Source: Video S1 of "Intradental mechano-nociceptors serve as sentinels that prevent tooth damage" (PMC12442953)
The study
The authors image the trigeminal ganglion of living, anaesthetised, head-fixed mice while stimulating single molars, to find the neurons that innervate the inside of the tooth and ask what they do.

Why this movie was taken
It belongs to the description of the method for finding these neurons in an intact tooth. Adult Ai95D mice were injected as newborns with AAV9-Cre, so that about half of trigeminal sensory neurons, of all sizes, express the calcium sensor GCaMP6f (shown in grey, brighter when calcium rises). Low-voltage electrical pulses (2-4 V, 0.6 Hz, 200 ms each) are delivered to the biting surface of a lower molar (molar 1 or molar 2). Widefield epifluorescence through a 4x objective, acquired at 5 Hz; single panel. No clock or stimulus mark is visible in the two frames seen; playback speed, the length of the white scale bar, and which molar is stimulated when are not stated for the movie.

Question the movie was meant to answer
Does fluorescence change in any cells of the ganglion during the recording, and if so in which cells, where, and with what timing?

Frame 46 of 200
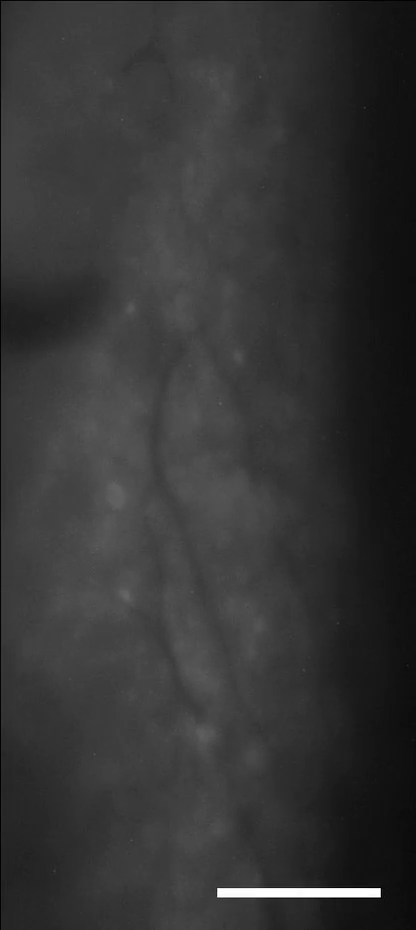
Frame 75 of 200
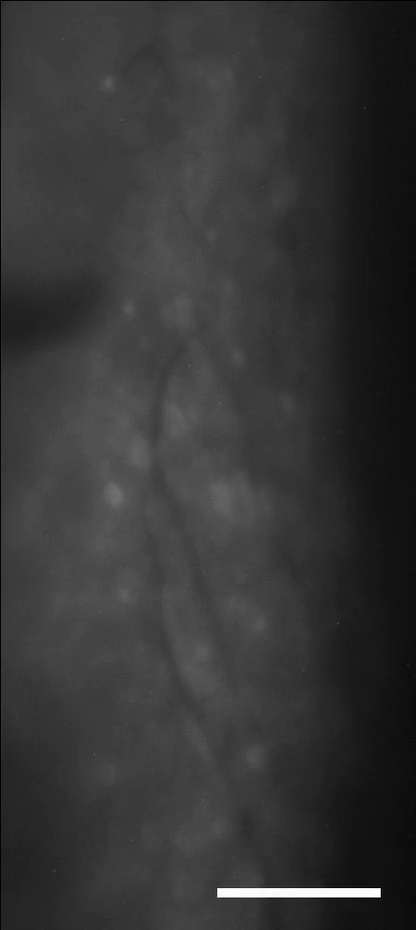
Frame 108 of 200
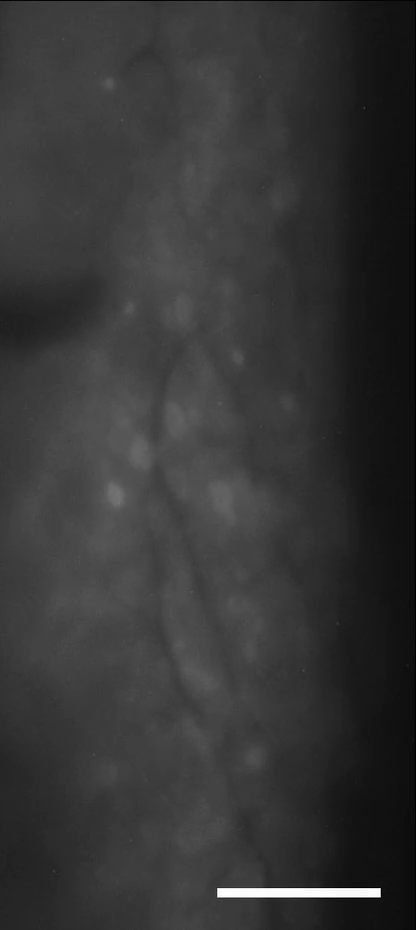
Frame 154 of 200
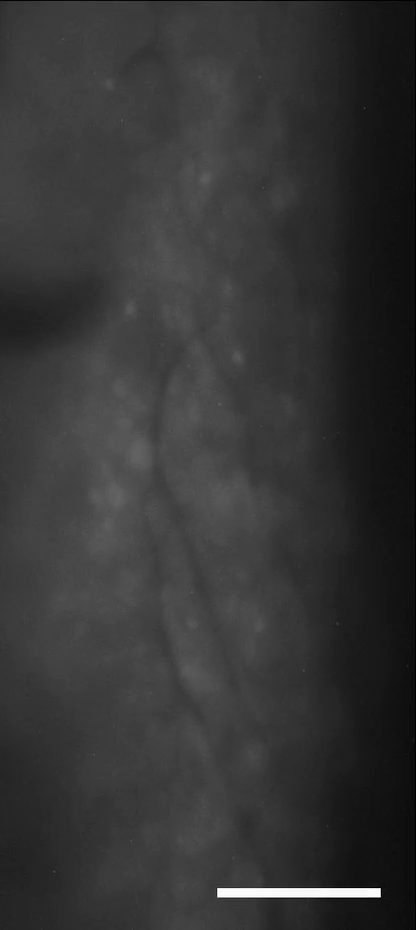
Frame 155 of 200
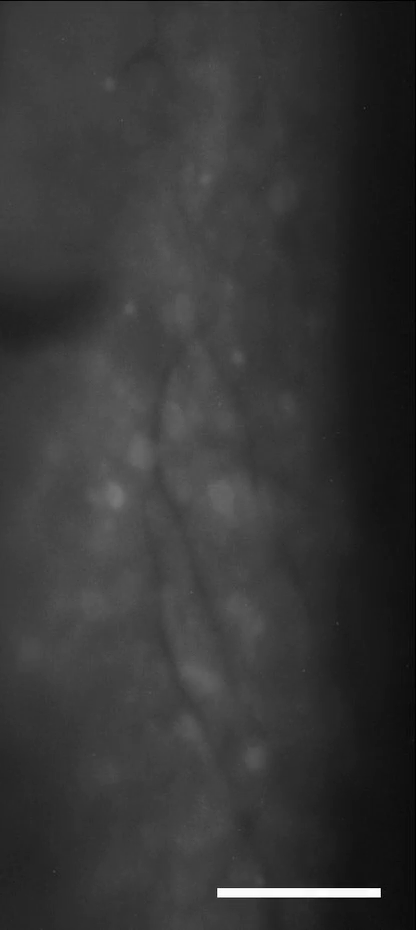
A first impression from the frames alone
One driven neuron builds up more than its own decay rate predicts, then falls slowly before it falls fast. Seen: this soma is barely distinguishable in frames 46-57, weak at 63, clear by 74-80 and strongest around 97-131, while the frame-46 soma is strong from the second volley. The notes give a decay constant of about 1.9 s against a pulse interval of about 1.67 s. Simple linear summation would then leave about 40% at each trough and settle at about 1.7 times the first response within three or four pulses. The notes instead report about two-thirds or more kept at the trough, and only about a third lost by frame 163, yet the cell is nearly gone by 171. A slow start followed by a faster fall does not fit one exponential. Inference: the neuron may add spikes per pulse (facilitation or afterdischarge), recruit store release or mitochondrial buffering, or sit where GCaMP6f responds non-linearly. Sensor cooperativity alone could hide the first small responses, and slow focal drift into this cell could imitate growth.

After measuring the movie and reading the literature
Two tooth neurons brighten stepwise under repeated pulses
During 14 electrical pulses to a tooth, 2 of 15 measured nerve cells grew to more than three times their first response and faded slowly at first afterwards; the paper already plots such build-up, and slow calcium clearance seen through a non-linear sensor explains most of it.

The mechanism is untested here: no spikes were recorded, and one test came out partly against my preferred reading.

When a molar is pulsed 14 times, 13 of the 15 ganglion neurons I measured respond with late peaks 0.8-2.2 times their first. Two do not. The soma beside the main vessel starts at 4.4 grey levels and reaches about 20-23, 4.8 times its first response, or 3.4 times without neuropil subtraction; a dimmer, diffuse soma gives 4.5 or 3.8. Between late pulses the first keeps about three-quarters of its signal. After the last pulse it loses a third by frame 163, then falls proportionally faster, with a quarter left at 171. Noise, drift, focus and clipping do not explain this.

The first reader's argument against one fixed linear decay holds for this cell. It does not require unusual biology. Slow clearance of about 4 s, read through a steep, saturating sensor curve, reproduces most of both traces from equal impulses (R2 0.978 and 0.984). Such a curve hides small early signals, flattens the top and speeds the late fall. GCaMP6f supralinearity is documented, although mainly for spikes closer than 100 ms.

The model is incomplete. It under-predicts the first peak. It predicts equal fall speed at matched brightness early and late. That holds with full neuropil subtraction (p 0.08 and 0.61), but with none the early falls are faster in both cells (p<0.001 and 0.006, from overlapping samples). Clearance may therefore slow with use, as large sensory neurons show after long trains. Rising drive also improves both fits, but its size depends on background subtraction, 3 of 15 cells show it including one with little build-up, and jittered simulations imitate it. Free drive fits better in all 15 cells, so it does not mark these two.

Stimulus strength did not rise generally in this movie, since eight fast cells stayed flat. A near-threshold cell could still be affected.

The source paper already plots the build-up. Figure 1C shows individual neurons climbing, and Figure 2A shows the average of 13 neurons climbing in three trains. Other panels show flatter trains. The same neuron can climb in one train and start high in another, which suggests, but does not show, that input matters as well as the sensor. The passages I read call the responses phasic and do not discuss build-up. The other three movies contain no ganglion imaging.

Verdict: real, in 2 of 15 cells, already plotted, and mostly ordinary. What is left as new is only the shape of the final fall, which needs raw data and spike recording.

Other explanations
1. Rising spikes per pulse. For: fitted drive rises about 2.6-fold in T and H. A rise of more than 1.5-fold with BIC gain over 10 occurs in 3 of 15 cells (T, H, O) with full subtraction. Against: falls to 1.7 (T) and 1.3 (H) with no subtraction; O shows the same fitted rise with little build-up (1.4), and N and G give falling drive; equal-drive simulations with jitter return 1.0-2.3. About 20% as main cause, 40% as contributor.
2. Changing stimulus strength at the tooth. For: the anode is hand-held; in the source figures the same neurons differ between trains (1C) and the average of 13 neurons starts tiny and climbs in each train (2A), as improving contact would give. Against in this movie: 8 fast cells stay flat (0.86-1.12). A neuron near threshold could still be affected. About 12%.
3. Use-dependent slowing of clearance, store release or mitochondrial buffering. For: the matched-level test with half or no subtraction, and published plateaus after over 50 spikes. Against: no clear effect with full subtraction; saturable extrusion alone fits T worse than the Hill model (R2 0.941 against 0.974). About 12%.
4. Focus drift or neighbouring light. Against: stable sharpness, return to baseline, neighbours with other time courses. About 1%; H is diffuse, so its kinetics are less secure.
5. One fixed linear kernel: rejected for T; for H a free non-exponential linear kernel fits 0.976-0.985, so H alone does not reject linearity.

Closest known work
PMC12442953 (source, opened): same preparation; Fig 1C and 2A plot pulse-by-pulse build-up; not discussed in the passages read. Left as new: only the kinetic analysis of the final fall.
PMC12969412 (same group's protocol, opened at passages): same stimulation with current monitoring; no passage found on build-up; its Fig 6 could not be viewed.
PMC12045362 (opened): GCaMP6f supralinear (10 spikes at 100 Hz about 20 times one) and decay about 1.5-fold slower after 10 spikes. Same sensor; differs in cell type and time scale. It also reports linear summation beyond 100 ms in boutons, so it supports within-burst effects more directly than summation across 1.67 s.
PMC5898788 (opened): in vivo DRG, GCaMP6s, summation above 1 Hz, single-spike decay about 0.7 s, wide variation between neurons.
PMC6709205 (opened): large DRG neurons ex vivo, GCaMP6s; decay lengthens with stimulation frequency, and over 50 spikes gives a plateau in the decay. Nearest to the slow-then-fast fall; differs in sensor, ganglion and single trains.
PMC7613464 (abstract only): wind-up in dorsal horn, a different site.

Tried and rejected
Drift and focus as the cause.
Single-exponential and free linear kernels: rejected for T, not for H with a free kernel.
Saturable extrusion alone: worse.
Resting-calcium offset: no gain at fixed exponent.
My first reading that matched-level falls are the same early and late: holds only with full neuropil subtraction; withdrawn as proof.
General rise in stimulus strength in this movie: flat in 8 fast cells.
Free per-pulse gains: best in 15 of 15 cells with full subtraction, so not diagnostic of T.
Build-up against slow recovery: rho 0.42, p 0.12, not significant. Build-up against small first response: rho -0.81, partly built in.
Literature search for this in trigeminal or pulp neurons: no direct match besides the source group.

